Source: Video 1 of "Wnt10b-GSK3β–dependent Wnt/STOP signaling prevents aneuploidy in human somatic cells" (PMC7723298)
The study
The authors alter Wnt signaling in cultured human cells, mainly the chromosomally stable line HCT116, and test whether this affects spindle microtubule growth, chromosome segregation and chromosome number.

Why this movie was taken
It is the example recording for the microtubule growth assay. A living HCT116 cell was transfected with EB3-GFP, a tagged protein that binds microtubule plus tips, and filmed 48 h later. The Eg5/KSP inhibitor Dimethylenastron (2 μM; 1 h in the caption, 2 h in the methods) was added to hold cells in prometaphase with a monopolar spindle. The caption names no other treatment; the text cites the movie while describing cells treated with the Wnt inhibitor DKK1, so whether this cell received it is unclear. Single panel, grayscale, apparently inverted so that EB3-GFP signal is dark. 60x objective, deconvolved, one image every 2 s, 16 frames. No clock or scale bar is visible.

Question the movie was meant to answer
Where is the EB3-GFP signal in this mitotic cell, and how does it change from frame to frame, so that microtubule growth can be measured?

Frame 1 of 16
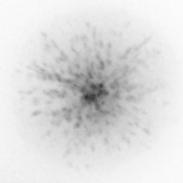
This mitotic HCT116 cell has built a monopolar spindle: its microtubules radiate from one central focus, because the Eg5 inhibitor blocks the kinesin that normally slides antiparallel microtubules apart and separates the two centrosomes. Microtubules are nucleated mainly at the centrosomes, where their minus ends gather, while their plus ends grow outward by adding GTP-tubulin. EB3 recognises the nucleotide-dependent lattice state just behind a growing end and exchanges rapidly there, so EB3-GFP forms a short comet that vanishes when growth stops. The assay follows comets every 2 s to measure how fast plus ends grow, the rate that altered Wnt signaling might change; the single pole makes the outward paths easier to follow.

EB3-GFP is densest in an irregular, lobed cluster at the centre, which probably holds both unseparated centrosomes and many crowded young plus ends, although individual centrosomes cannot be identified. Around it, short streaks aligned mostly along radii extend toward the cell periphery in all directions, as expected for many ends growing at once, and the diffuse haze fits a soluble EB3 pool plus out-of-focus signal. Chromosomes are unlabelled, so their arrangement is unknown, and one frame cannot yet show direction or speed of growth.

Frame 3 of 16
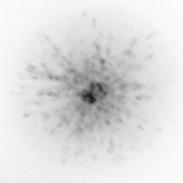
Plus ends are now visibly growing away from the single pole, which supports reading the streaks as EB3 comets. Over the 4 s, several isolated EB3-GFP spots near the cell periphery step outward along their radii in both intervals, on at least three sides of the aster. The comet moves without any EB3 molecule travelling far: new GTP-tubulin adds ahead, and EB3 binds there and leaves the ageing lattice behind. Closer in, one dense spot barely advances; its end may be growing slowly or steeply through the focal plane, or successive ends may occupy the same place.

The central cluster stays put but now resolves into two adjacent domains, one compact and one ring-like with a paler middle. These are probably the two centrosomes, held together by Eg5 inhibition, each surrounded by newly growing ends. They do not move measurably apart, and a small focus change could explain the clearer ring.

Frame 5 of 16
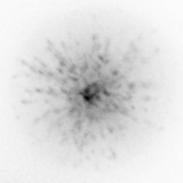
Plus-end growth keeps turning over across the aster: some comets advance while others fade, so each EB3-GFP spot marks only a passing growth episode. Several comets continue outward over these 4 s, but a few spots near the cell edge, well defined earlier, become faint or disappear. Those ends may have stopped growing, perhaps on nearing the cortex, and lost their EB3-binding lattice as GTP was hydrolysed, or they may have left the focal plane. Meanwhile, a dense spot appears at mid-radius, probably another growing end coming into focus or one that has resumed growth. The slow spot nearby still shifts only slightly outward.

The pole stays in place, but its two domains become unequal. The compact one keeps its position and strengthens into a dense wedge, while the ring-like one dims to a thin rim around a paler patch, with a separate short streak on the far side. Growing ends leave the pole within seconds, so a domain that holds its place probably marks a standing source such as a centrosome. The dimmer domain could be a second centrosome sending out fewer ends for the moment, or only crowded young ends; a focus change could also contribute.

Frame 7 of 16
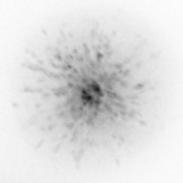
Individual plus ends keep growing at a nearly steady rate, so tubulin addition at these tips runs without an obvious pause. Two well-isolated comets on different sides of the aster, one at mid-radius and one near the cell edge, advance by similar steps in both 2 s intervals and cover nearly the same distance, each step about one-twentieth of the way from the pole to the cell edge. Such uninterrupted runs suit a speed measurement, although without a scale bar I cannot give the rate in micrometres. Beside the slow mid-radius spot, a second dense end appears on its pole-facing side, and 2 s later the two are one spot slightly farther out; a faster end has probably caught up with it, so this spot no longer reports one end's speed. On one flank, comets line up in long radial files, probably successive ends following neighbouring or bundled microtubules.

At the pole, the ring-like domain returns, then becomes a dense patch facing the compact one across a pale gap. Both lie close to where the two domains lay at first, so the second had dimmed rather than disappeared. Two neighbouring sites that hold their places without separating, while the EB3-GFP around them fluctuates, fit two unseparated centrosomes emitting changing numbers of ends. A centrosome marker would be needed to confirm them.

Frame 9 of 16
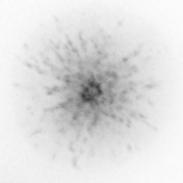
Plus ends keep growing outward on several sides of the aster, and the similar steps of separate comets suggest that they share much the same tubulin supply and assembly conditions. Four well-isolated EB3-GFP comets on different flanks advance in both 2 s intervals by roughly comparable distances. An end near the cell edge behaves differently: its EB3 signal sharpens, then stays almost in place and pales. It may have slowed against the cortex, or it may be tilting out of focus. The merged mid-radius spot stretches into a radial streak that moves outward, then breaks into faint spots, which fits overlapping ends separating better than one stalled end.

At the pole, the two facing patches weaken and give way to an almost closed ring of small foci around a pale middle. The ring still includes both earlier sites, with further foci bridging them, probably young ends crowded between two sources. The two-centrosome reading therefore survives, but young ends emerging around shared centrosomal material, or a focus change, could look the same.

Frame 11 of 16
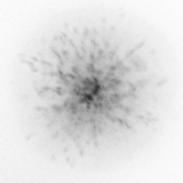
Plus-end growth continues at a steady pace in some microtubules, while other growth episodes end near the cell periphery. One isolated EB3-GFP comet beyond mid-radius advances by equal steps in both 2 s intervals, and another nearer the edge keeps moving outward in both, so these ends have not stopped growing. On another flank, a peripheral comet moves outward once and then disappears, through either loss of its EB3-binding cap or departure from the focal plane. A further peripheral comet advances less in the second interval as it shortens and pales, which fits slowing growth. Elsewhere, a dense spot and the fainter streak ahead of it become one long, straight streak, probably because successive ends follow the same or bundled microtubules; such merging makes individual tracks ambiguous.

At the pole, the ring opens within 2 s into a curved band and a compact focus, which lie over the same two sites as before and persist without separating. Centrosomes are unlikely to rearrange so quickly, so the ring was probably emerging young ends or an effect of focus. Whether these domains mark two centrosomes still needs a centrosome marker.

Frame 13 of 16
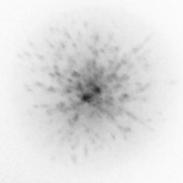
Plus ends keep elongating outward, and some microtubule paths carry more than one growing end. On one flank, two EB3-GFP comets that appear to lie along nearly the same radius advance together, keeping a roughly constant gap, so neither end clearly outruns the other; they probably grow on neighbouring or bundled microtubules. On another flank, the long streak noted earlier moves outward while resolving into a denser rear spot and a fainter tip, which supports reading it as successive ends. One isolated comet near the cell edge still advances in both 2 s intervals as it pales, so its growth has not visibly stopped; it may have a smaller EB3-binding cap or be leaving the focal plane.

At the pole, the curved band contracts to a compact focus facing the other one, and both stay nearly in place. This strengthens the two-centrosome reading: two neighbouring nucleation sites, held together under Eg5 inhibition, would explain a pair that keeps its position better than young ends alone, because such ends move off within seconds. Focus could still sharpen the pair.

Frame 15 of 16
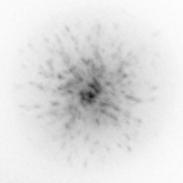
Plus ends continue growing from the aster while older growth episodes end at its edge, so the monopole stays highly dynamic without changing its overall organisation. Isolated EB3-GFP comets on three flanks advance outward in both 2 s intervals. Where two ends follow nearly the same radius, the leading one pulls ahead and their gap widens; ends on similar paths can therefore grow at different speeds, though a tilted path or a wrong match between frames could mimic this. The long peripheral streak fades to a faint tip, probably through loss of the EB3-binding caps or departure from focus. Nearer the pole, scattered spots on one flank give way to parallel radial streaks, which fit several ends growing along neighbouring microtubules.

At the pole, the two foci spread and subdivide into smaller spots and short streaks, but their two domains stay adjacent. Two unseparated centrosomes, each surrounded by changing young ends, remain the likeliest reading, although a slight focus shift could contribute.

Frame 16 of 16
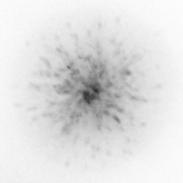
Over this last 2 s interval, plus ends keep growing from a pole that stays single, so Eg5 inhibition suppresses spindle bipolarity without stopping microtubule assembly. Isolated EB3-GFP comets on several flanks each step outward by roughly similar distances, while two distinct peripheral comets fade almost completely, through loss of their EB3-binding caps or departure from focus. On one flank, a long radial streak resolves into a rear spot and a denser leading comet, again fitting successive ends on neighbouring or bundled microtubules.

At the pole, the scattered spots consolidate into a broad patch beside a compact focus, still adjacent across a narrow pale gap. Their persistence modestly favours two unseparated centrosomes, although focus may shape the pattern and no centrosome marker confirms it. Across the 30 s, individual growth episodes turn over within a stable aster. The outward tracks can support a speed measurement, but this one cell cannot show whether Wnt signaling alters that speed.

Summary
In this mitotic HCT116 cell, Eg5 inhibition keeps the spindle monopolar, so microtubules radiate from one focus and plus ends grow toward the periphery. EB3 binds the young lattice behind each growing tip and exchanges rapidly, so a comet marks growth without individual EB3 molecules travelling far.

At 0 s the aster is already formed. By 4 s isolated comets have stepped outward on several sides, and throughout the movie nearly all trackable ends move outward at a similar, steady rate, about one-twentieth of the pole-to-edge distance every 2 s. At that pace an end would cross from pole to cell edge in roughly 40 s. From 6 to 8 s onward some comets near the cell edge fade, through cap loss or departure from focus, while others appear. Comets lie in radial files on one flank by 12 s, and from 20 s individual pairs can be followed along nearly the same radius, probably on neighbouring or bundled microtubules.

The pole stays single to 30 s. Its EB3 signal changes shape, including a brief ring at 16 s, but two adjacent sites keep nearly the same places and do not separate, probably two unseparated centrosomes surrounded by changing young ends. Individual growth episodes thus turn over within a stable aster.

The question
The movie answers this clearly for location and direction, and for growth rate only in relative terms. EB3-GFP is densest at the single pole, forms short radial comets throughout the aster, and has a diffuse background (frame 1). Comets move outward between frames, first in frames 1 to 3, while others fade or appear (frames 3 to 5). Of 137 tracks lasting at least 6 s, 122 moved clearly outward, and the typical step showed no trend from start to end. Projected steps are longest at mid-radius and shorter near the pole and at the cell edge, which could reflect tilted paths, slowing at the cortex, or both. Without a scale bar I cannot give a speed in micrometres, and crowding near the pole and shared paths make tracks ambiguous. One cell of uncertain treatment cannot test a Wnt effect.

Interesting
1. Two adjacent EB3-rich sites persist at the pole, clearest at 24 s and still present at 30 s; one is almost lost at 8 s and a ring spans both at 16 s. The pole pattern stays recognisably similar over 16 to 24 s, whereas the pattern of individual comets is largely replaced within about 4 s, so the sites are probably standing sources such as two unseparated centrosomes with fluctuating microtubule output. Confidence is moderate, because focus could reshape them and nothing labels centrosomes. Imaging EB3 with a centrosome marker such as centrin or γ-tubulin, in fast z-stacks, would test this.

2. Two comets share nearly the same radius more often than chance predicts, sometimes at different speeds, although in so crowded an aster many alignments must be accidental. The excess could mean bundled microtubules or augmin-dependent branching from existing ones. I am fairly sure of the excess, but unsure of the cause. Labelled microtubules at higher resolution, with augmin depletion, could separate these.

3. One dense mid-radius spot creeps outward from 0 to 8 s at about a third of the usual rate. It is probably caught by a faster end at 10 to 12 s, then stretches and breaks up by 16 s. A steeply tilted or slow-growing end is likeliest. An end at a kinetochore is less likely: in HeLa metaphase cells kinetochores average about a tenth of the growth speed of astral microtubules, 1.8 against 17 µm per minute (PMC4457160). Confidence is low. A kinetochore marker such as CENP-A, imaged with EB3 in three dimensions, would distinguish them.

